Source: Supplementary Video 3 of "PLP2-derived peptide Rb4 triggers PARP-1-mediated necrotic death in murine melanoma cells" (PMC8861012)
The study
The authors test Rb4, a synthetic peptide from the N-terminus of the membrane protein PLP2, on cultured tumour cells and in mice. Scr-Rb4, a peptide with a scrambled sequence, serves as the control peptide.

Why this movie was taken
It belongs to a set of live recordings of B16F10-Nex2 mouse melanoma cells left untreated, given Rb4 or given Scr-Rb4 (peptides at 0.15 mM in RPMI medium). Neither the caption nor the frames name the treatment; from the order used in the paper this is probably Scr-Rb4, but that is not confirmed and it could be the untreated control. Single panel, phase contrast, no fluorescent marker, in a Nikon BioStation at 37 °C and 5% CO2. The frames print a 10x objective (the methods say 20x). One image every 20 min; the printed clock runs from 0 h 20 min to 24 h 00 min. Filming began up to 1 h after the dish was placed in the instrument. No scale bar is visible in the frames seen.

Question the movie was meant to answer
How do the shape, number and arrangement of the cells behave over 24 h in this condition?

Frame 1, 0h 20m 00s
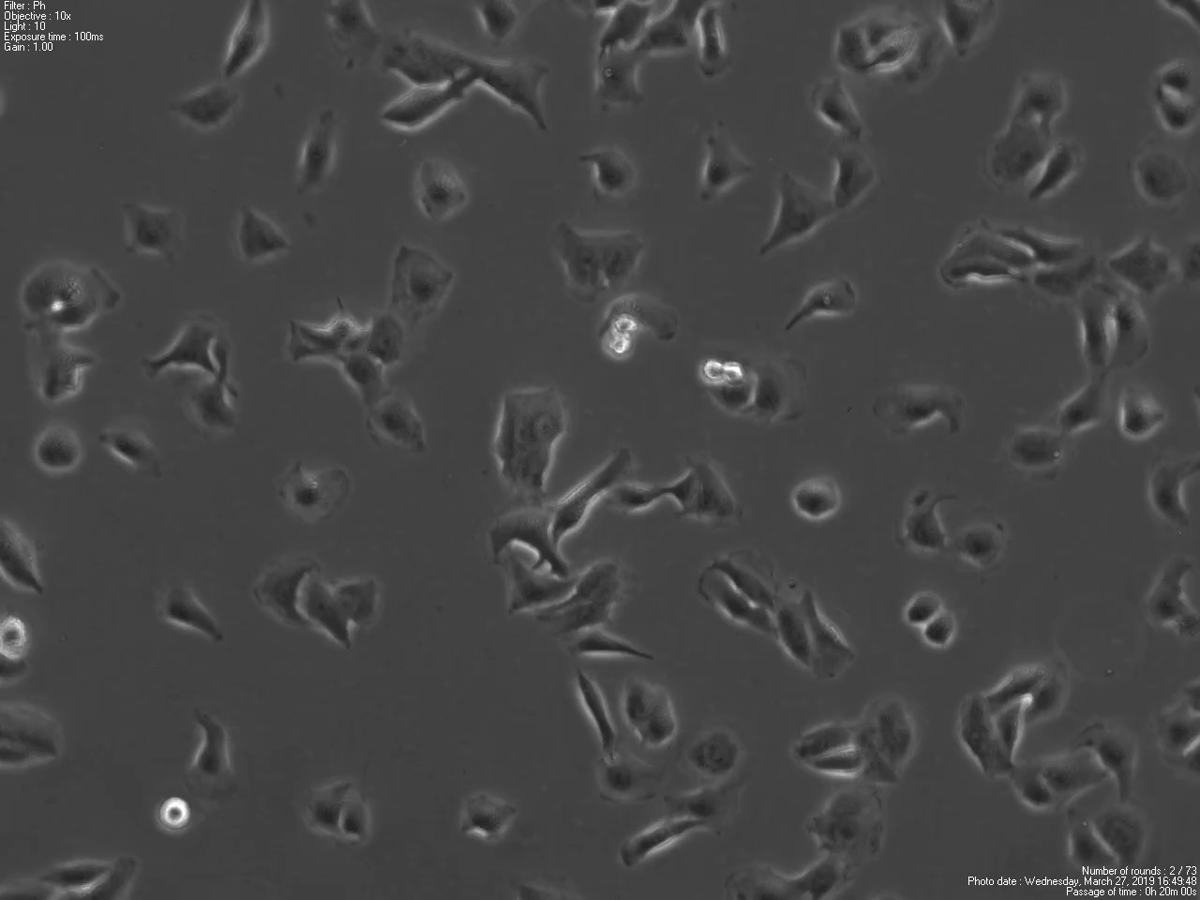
B16F10-Nex2 melanoma cells grow as an adherent, loosely connected population. Each cell grips the dish through integrin adhesions, pushes out actin-driven lamellipodia, and pulls in its rear by myosin contraction. B16 lines divide quickly in culture (about 17 h per doubling measured for B16F10 in one study [PMC3750233]), rounding up for mitosis and respreading afterwards, so an unimpeded population should fill much of its free space within a day. The experiment asks whether these cells keep their shape, motility and proliferation in this condition, probably the scrambled peptide though possibly no treatment, as the baseline for judging Rb4.

At 20 minutes on the clock the cells are attached, mostly spread and well below confluence, with wide bare substrate between single cells and small clusters. Many are polarised: some draw out tapered tails, and others spread a thin, fan-like lamella ahead of a thicker body, which suggests migration, though one frame cannot show movement. A few have rounded, and one tightly apposed round pair is probably a just-divided cell, so the population appears to be cycling. A smooth, very refractile sphere and two bright doublets lying against spread cells have the shapes expected of mitosis, although single dying cells or debris cannot be excluded from one frame.

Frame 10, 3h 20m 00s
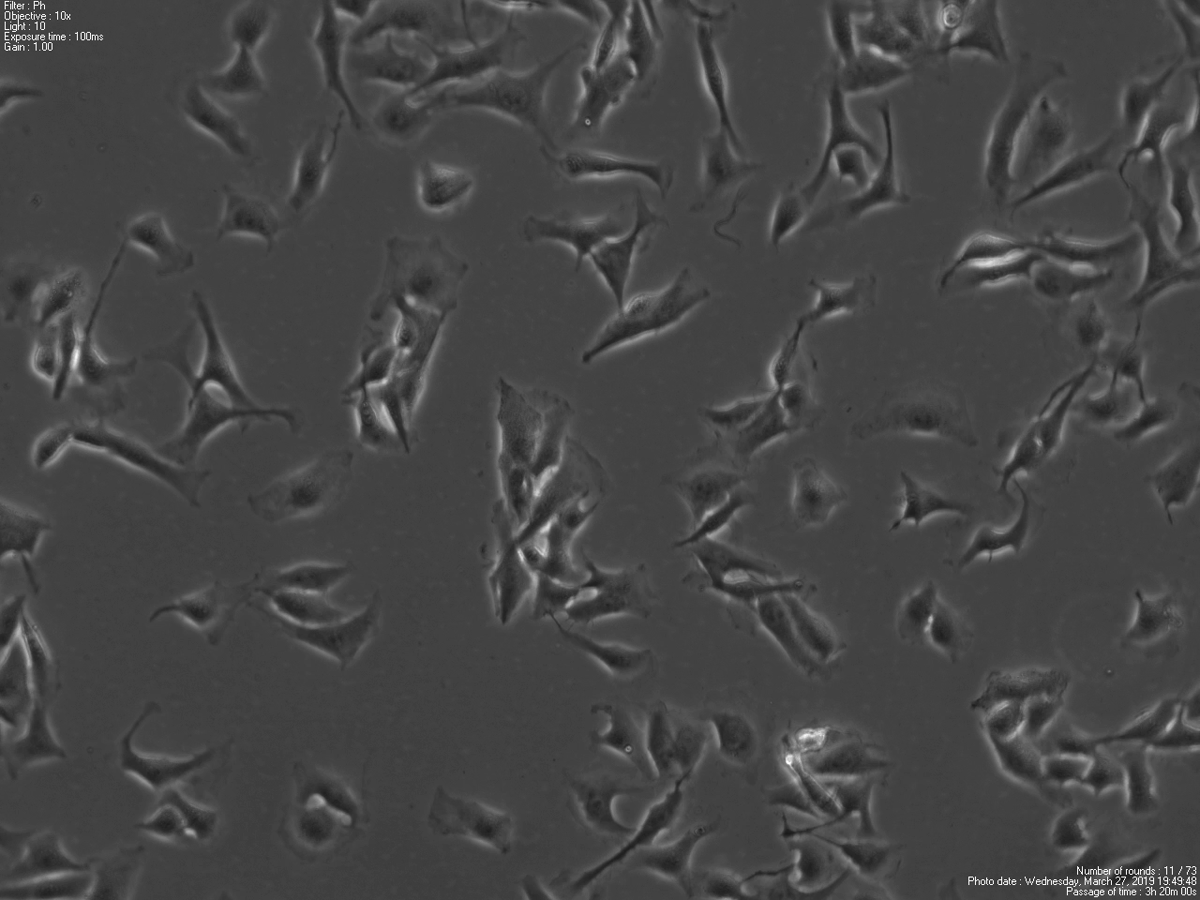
The melanoma cells are dividing and migrating at the same time. The isolated bright sphere became a doublet and then two small adherent cells by 1 h, and one of the doublets lying against a spread cell flattened in the same time. Since then other cells have rounded, appeared as bright doublets and respread within one or two 20-minute images, including one inside the central cluster. Dying cells would not reattach like this. The second early doublet differs: it shrank to a small granular body that lingered on its neighbours until about 2 h 20 min, so slow, uneven respreading or a death remains possible. The bright pair in the lower cluster is too recent to judge.

Between divisions, many cells have become spindle-shaped or stellate with long thin tails, probably because Rac-driven protrusion outruns rear release. Near the central cluster, two cells pulled a shared strand taut, then it let go and was drawn back into one of them, showing contractile tension. Clusters are tightening and exchanging members, while wide bare substrate remains. Nothing here suggests impaired adhesion, motility or division.

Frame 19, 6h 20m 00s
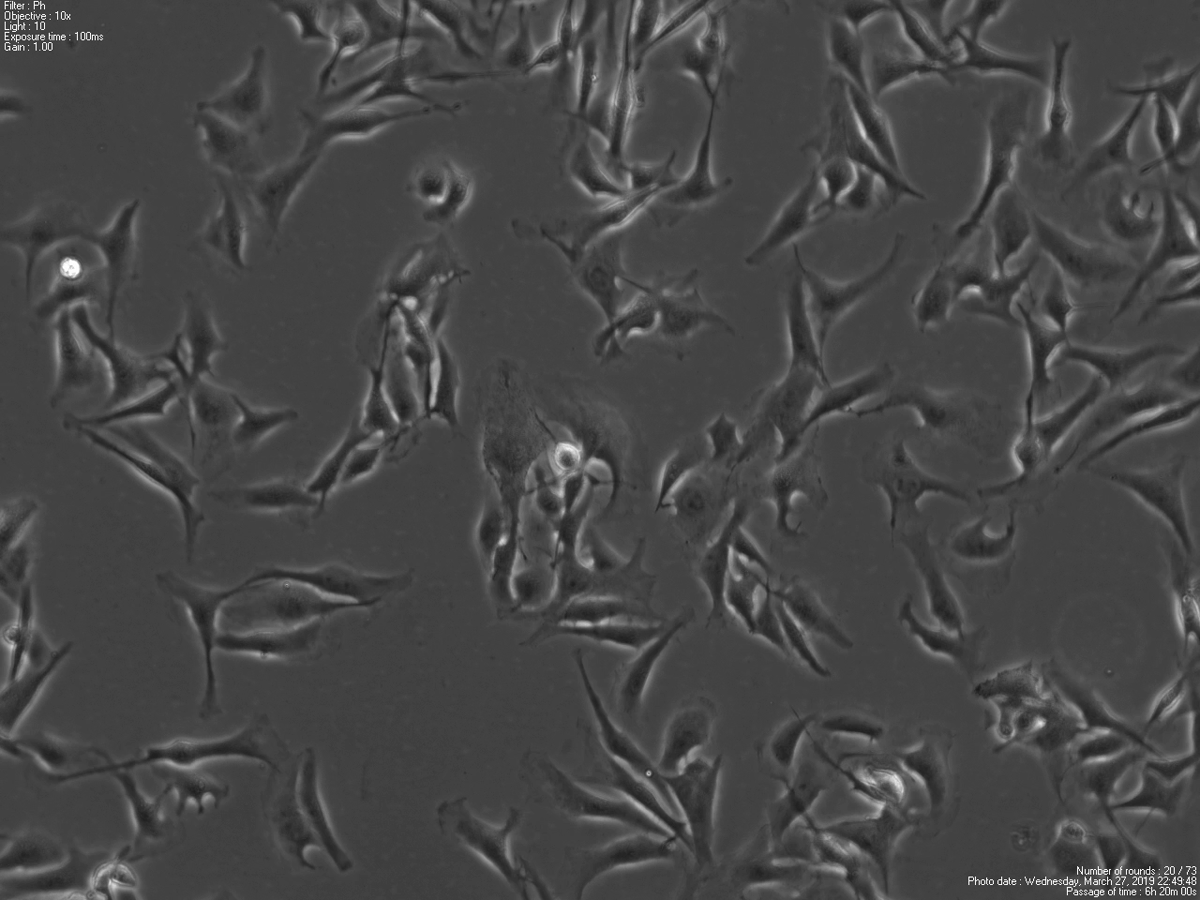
The melanoma population keeps dividing, and its daughters are filling space and lengthening existing groups. The bright pair left unjudged in the lower cluster had flattened by the next image, so it was very probably a division. A neighbouring cell then rounded up and was replaced by spread cells within 40 minutes. Doublets at the edge of the central cluster and later in the group beside it also flattened into adherent cells within about 40 minutes. This speed fits mitotic rounding, then rapid rebuilding of integrin adhesions.

Many cells are now slender spindles lying side by side, and chains join clusters that were separate. Probably crowding and contact guidance along neighbours align them, since the migrating cells still have open substrate.

One cell in the upper left group behaves differently: it became bright and lumpy, then shrank to a small, intensely refractile sphere over about an hour without respreading. It is probably dying, perhaps by apoptosis, but a single loss does not suggest a toxic response.

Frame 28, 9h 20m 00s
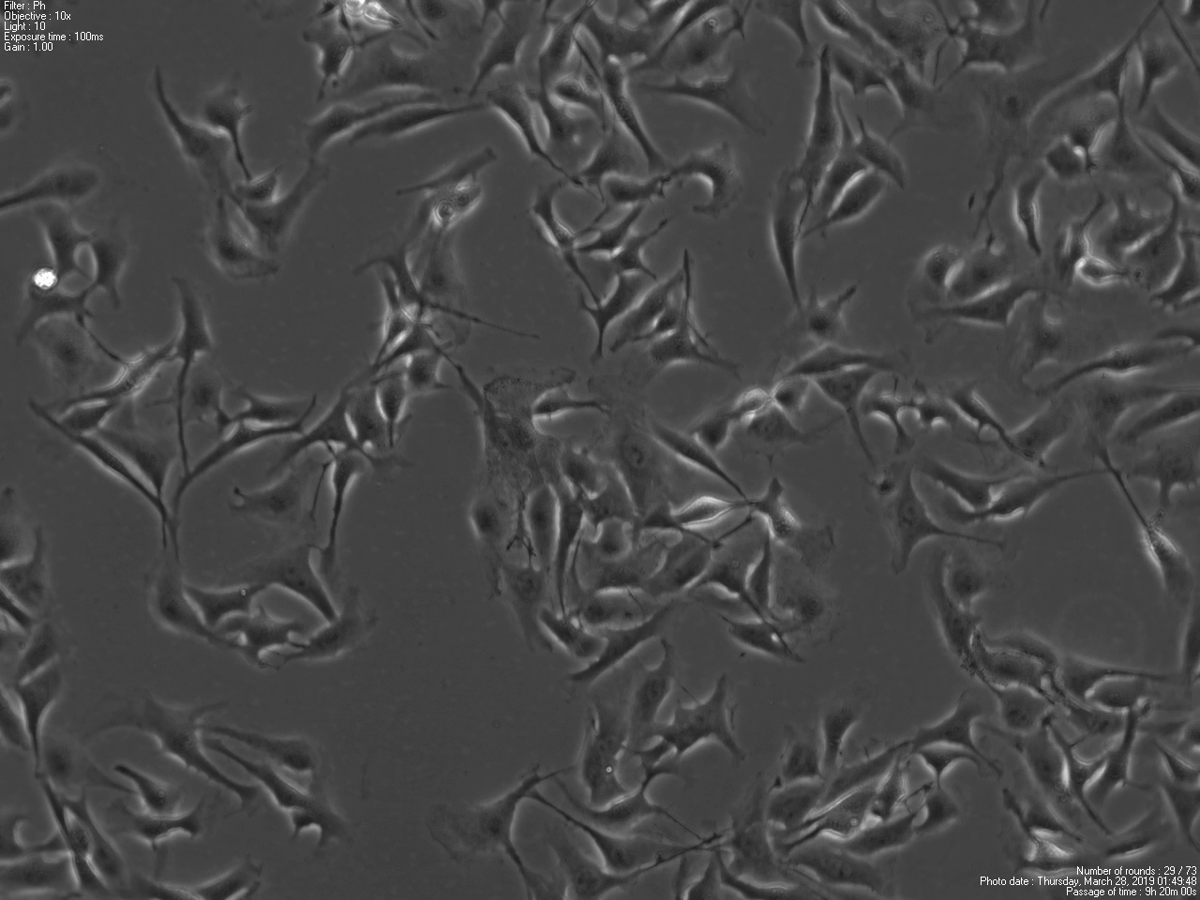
The melanoma population is still dividing, and its islands are now merging into a branching network. Two doublets on the crowded right side lost their bright, rounded form within 20 minutes. A cell enclosed by spindles in the lower left group rounded at about 7 h 40 min and was replaced by flat cells by 8 h 20 min. Another doublet gave spread cells in the upper central group. The pair in the chain right of the central cluster went from bright spheres at 9 h to small stellate cells at 9 h 20 min, so adhesion and protrusion recover very quickly after cytokinesis.

The central cluster has joined the group beside it and touches the chain on its other side. Daughters stay among neighbours and long tails bridge gaps, so cells probably hold weak, exchangeable contacts, perhaps cadherin-based, rather than dispersing evenly; large bare areas persist.

The small refractile sphere at upper left never respread and shifted along with its neighbours, strengthening the death reading. No comparable new loss is evident.

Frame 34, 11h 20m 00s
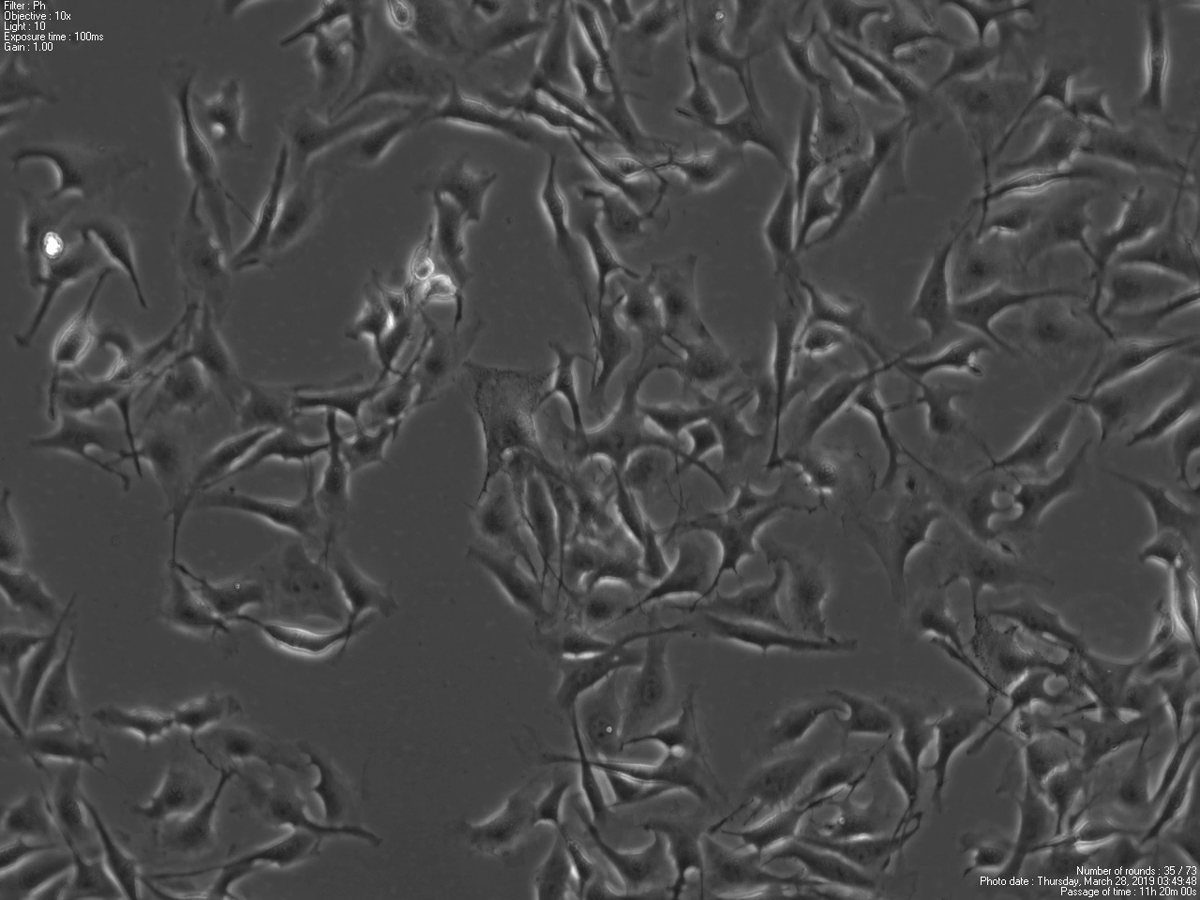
The melanoma population keeps cycling, and its descendants are thickening the network. Cells rounded or formed doublets in several separate groups and most lost that form within one or two images: a pair at the right side of the central cluster had flattened by 10 h, and one in the upper right-centre group by 10 h 20 min. Below the cluster, a refractile oval cell at 10 h gave way to flat cells by 10 h 40 min. Divisions are staggered, as expected of an unsynchronised culture.

Migration also remodels the network, and its links are reversible. The spindle that joined the central cluster to the left-hand chain at 9 h 20 min had let go by 9 h 40 min, opening a clear gap; broad, thin lamellae from both sides then advanced and by 11 h 20 min meet or nearly meet. The central cluster now connects to the group above, and cells from the right-hand chain have spread into the neighbouring gap. A broad, granular cell at the cluster's upper left edge has stayed nearly in place while slender neighbours rearranged; perhaps its adhesions are more stable.

The small dead sphere persists without respreading. The bright bodies in the chain left of the central cluster appeared too recently to call division or death.

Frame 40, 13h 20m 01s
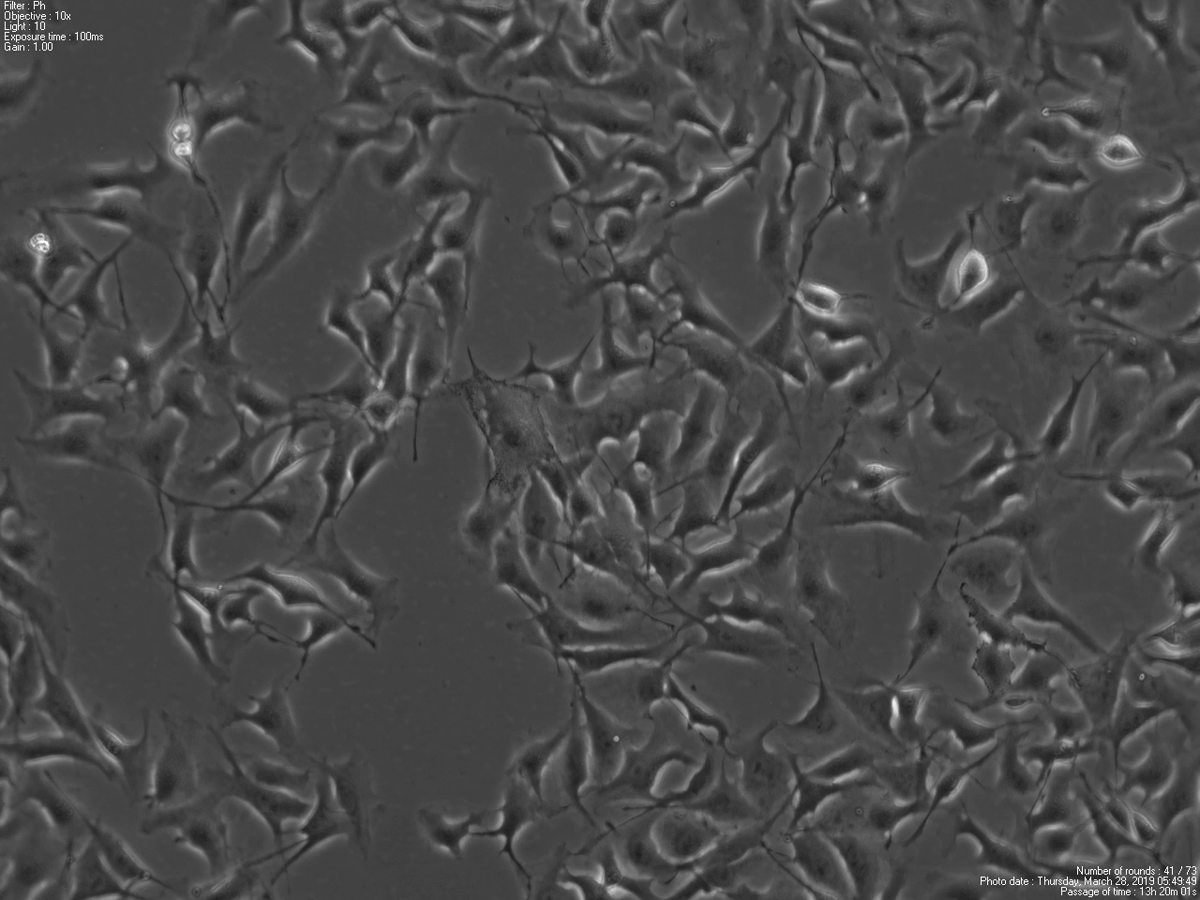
The melanoma cells are still dividing at many sites, and the two halves of the network are linked again. The bright bodies in the chain left of the central cluster had flattened by 11 h 40 min, so they were very probably dividing. Another cell in that chain rounded by 12 h, formed a doublet by 12 h 20 min and respread by 12 h 40 min. The lower left group produced two similar events.

Even a very flat cell can divide. A broad, granular cell in the lower right group stayed spread until 12 h 40 min, was a bright sphere at 13 h, and by 13 h 20 min had been replaced by two adjoining flat, granular cells. It therefore probably released and rebuilt most of its adhesions within 40 minutes, and both daughters kept the granular look. By about 12 h 20 min the left chain had reached a similar granular cell at the central cluster's edge, which still holds its place. Many cells on the crowded right now look shorter and more polygonal, perhaps because daughters start small and neighbours limit elongation.

Several newly refractile, lemon-shaped cells at right are probably rounding for mitosis, though their outcome is unseen. The dead sphere now looks granular, consistent with breakdown; no other clear death is visible.

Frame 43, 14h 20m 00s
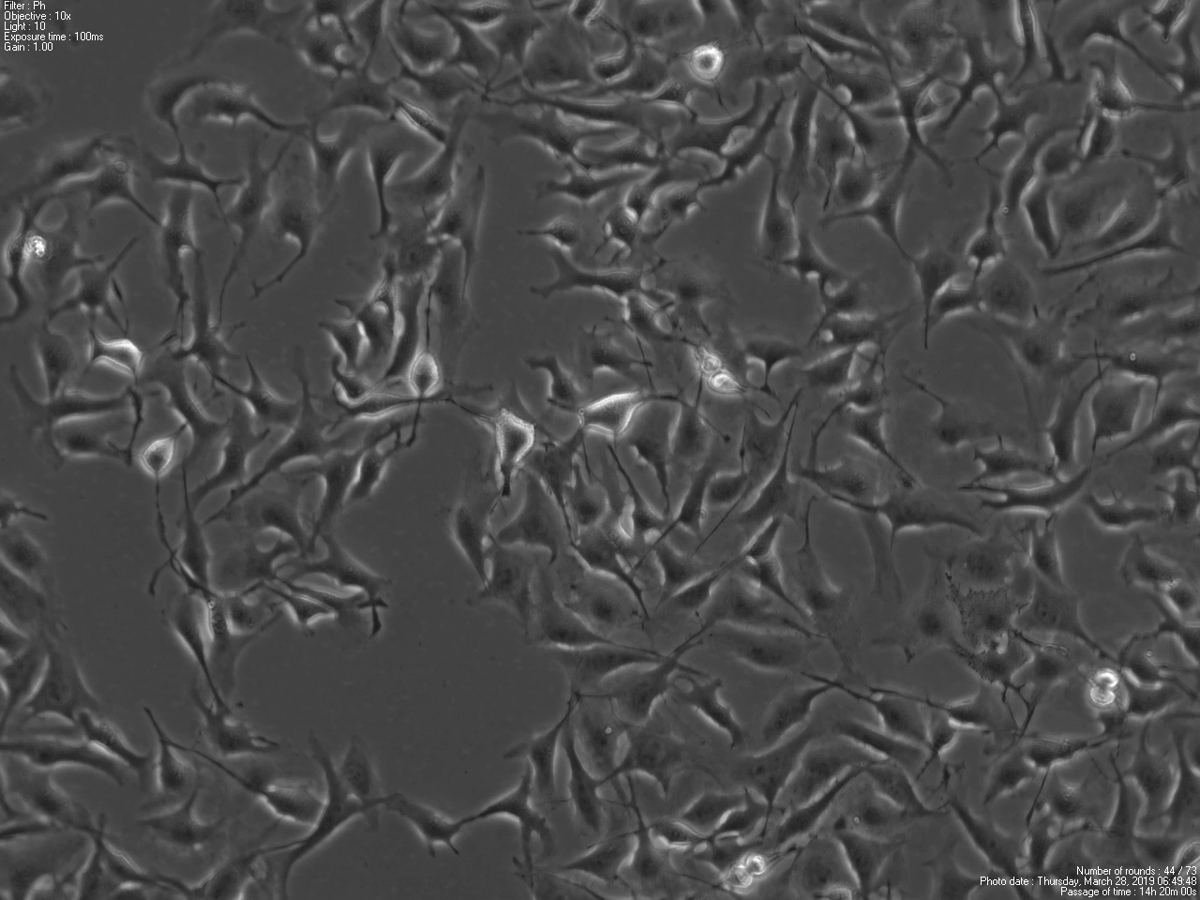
The melanoma cells are still cycling quickly, and one complete division can be followed. A spindle bordering the upper central gap became a sphere by 13 h 40 min, a doublet by 14 h and flat daughters by 14 h 20 min. The daughters separated along the mother's former long axis, with strands still anchored at both ends; in other cultured cells, such retraction fibres help orient the spindle and guide respreading. The lemon-shaped cells at right lost their refractility within one image, some leaving paired small cells, which supports division.

The broad granular cell and its flat neighbour held their area until 14 h, then both contracted into thick, bright bodies within 20 minutes. My suggestion of unusually stable adhesions therefore held only temporarily. They are probably rounding for mitosis, but contractile retraction or early death remains possible.

Below the large gap, extending cells have joined the lower groups. New bright spheres and doublets elsewhere await an outcome.

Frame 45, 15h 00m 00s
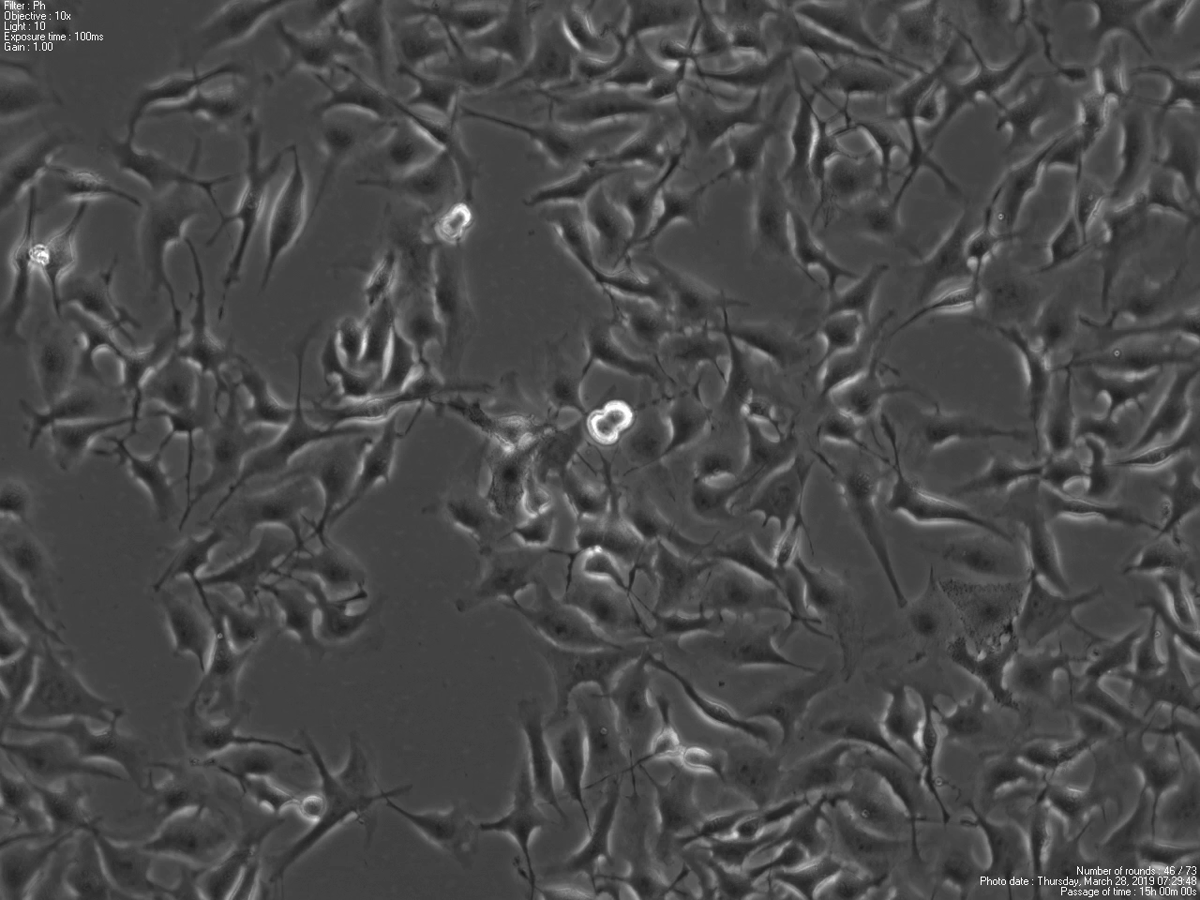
The melanoma cells are completing division, and the two broad cells that contracted by 14 h 20 min now look mitotic rather than dying. The one beside the central cluster's upper edge became a sphere by 14 h 40 min and a tight doublet by 15 h, so it was rounding for division. Its granular partner was already two bodies joined at a narrow waist at 14 h 40 min, and these became low, granular cells by 15 h. That is cleavage followed by respreading within one image. This repeats what the granular cell at lower right did at 13 h, so very flat cells can release their adhesions for mitosis and spread again.

On the right, several cells that were round or paired at 14 h 40 min had flattened by 15 h, as fast as before. A cell near the bottom rounded and then became paired bodies. New rounded cells still await an outcome.

Of the two granular daughters at lower right, the upper is now broad, with a dark, speckled margin, and has barely moved; perhaps it is thin and firmly attached. The dead sphere persists, and no new death is clear.

